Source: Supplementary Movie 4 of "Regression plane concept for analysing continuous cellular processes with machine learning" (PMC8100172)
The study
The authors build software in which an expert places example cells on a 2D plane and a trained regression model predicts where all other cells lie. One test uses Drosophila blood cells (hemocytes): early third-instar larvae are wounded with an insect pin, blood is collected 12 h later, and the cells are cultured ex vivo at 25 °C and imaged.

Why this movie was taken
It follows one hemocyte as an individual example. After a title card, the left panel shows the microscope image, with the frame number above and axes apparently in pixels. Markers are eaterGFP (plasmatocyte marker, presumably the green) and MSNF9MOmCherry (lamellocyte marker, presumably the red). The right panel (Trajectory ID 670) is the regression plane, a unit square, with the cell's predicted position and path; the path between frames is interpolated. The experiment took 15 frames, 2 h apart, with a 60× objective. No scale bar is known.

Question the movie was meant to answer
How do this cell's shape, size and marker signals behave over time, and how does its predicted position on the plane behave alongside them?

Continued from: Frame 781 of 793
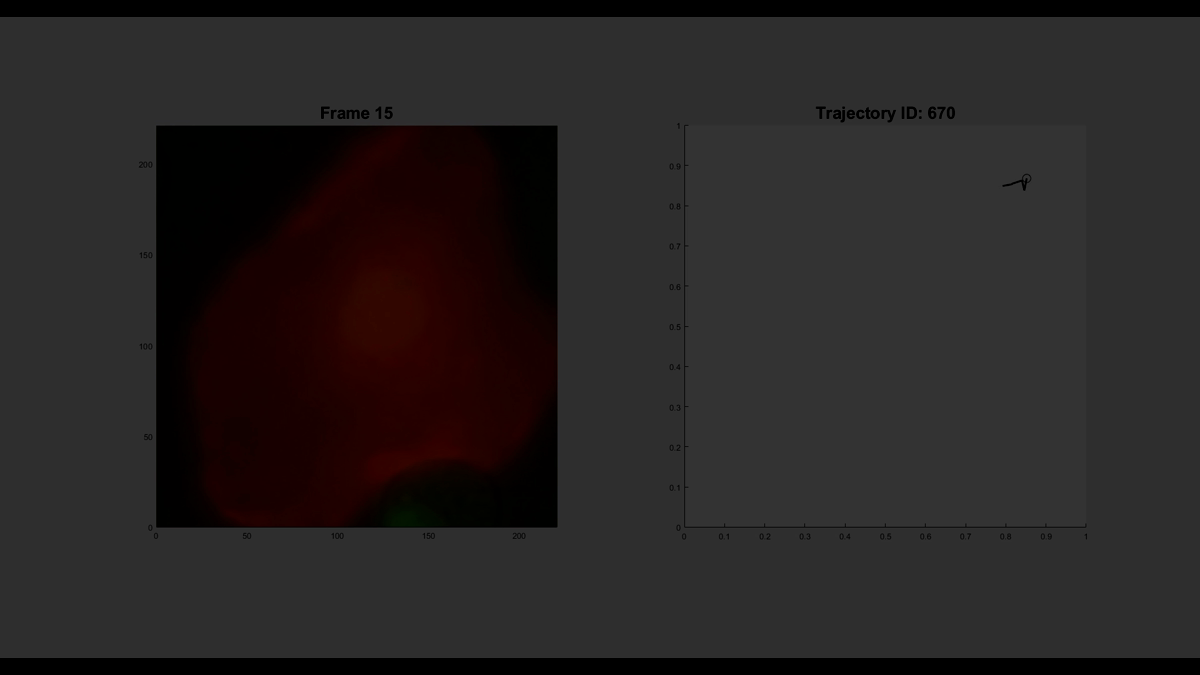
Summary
In other work, immune challenge makes *Drosophila* larvae produce lamellocytes, large flat hemocytes that encapsulate big targets; they arise from plasmatocytes and from dedicated precursors (PMC4945071). The larva here was wounded 12 h before bleeding, so the response may have begun before imaging.

At 0 h (image 1), the tracked hemocyte had an eaterGFP-bright nucleus (the published reporter is nuclear-targeted) and a faint, partly folded outline, with no distinguishable MSNF9MOmCherry. By 2 h (image 2) it had opened into a broader sheet, and by 6 h its nucleus had moved to the sheet's centre. Lamellocyte reporter rose most steeply at about 4–10 h (images 3–6), then more slowly, reaching a plateau only at about 22–24 h (images 12–13). Nuclear eaterGFP fell to less than half its first brightness but persisted. From about 18 h (image 10) the margin became angular and kept remodelling.

Reporter protein probably accumulated through new expression, whereas actin and adhesion probably drove the edge changes. A neighbour in contact showed eaterGFP without clear mCherry.

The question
The cell spreads first, gains MSNF9MOmCherry second while losing part of its eaterGFP, then remodels its edge. Its area in view changes little after 4 h. The prediction climbs from about (0.12, 0.53) to 0.82–0.84 in height during spreading (images 1–3), moves right from about 0.15 to 0.58 as mCherry rises (images 3–6), reaches 0.77 by image 9, and ends near (0.85, 0.87) at image 15.

The path thus tracks the visible changes, but it is computed from the same images, so it is not independent evidence. In companion Supplementary Movie 3, a hemocyte that stays small and round while gaining mCherry moves right at a height near 0.13, which supports reading the horizontal axis as reporter state and the vertical as spreading. Limits remain: the first outline is faint, the sheet leaves the crop late, and nuclear mCherry clips the display after image 9.

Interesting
1. Spreading precedes most mCherry gain (images 1–6). Flattening might promote lamellocyte gene expression, or both might follow one earlier signal, with reporter maturation adding delay. I am fairly sure of the order in this cell, but the round cell of Movie 3 gains strong mCherry at about an eighth of this cell's area, so broad spreading is not required in every cell. Restricting spreading on small adhesive patterns, or inhibiting actin assembly, while following *misshapen* transcripts would test it.

2. The nucleus keeps a weakened eaterGFP signal through image 15. The supplement calls this a type I lamellocyte and reports GFP in a fraction of both types, whereas circulating type I cells in wasp-infected larvae lack it (PMC4945071). It could be stable protein or continued *eater* expression. I am confident GFP persists, less sure why. A short-lived GFP and *eater* RNA imaging would distinguish these.

3. The converted cell curves around an eaterGFP-positive neighbour, with a bright mCherry cap at the contact (image 15). This could be local thickening, a fold or early wrapping. The cap is clear, but its function is speculative. Membrane and actin markers with 3D imaging every few minutes, plus counts across many contacts, would test it.

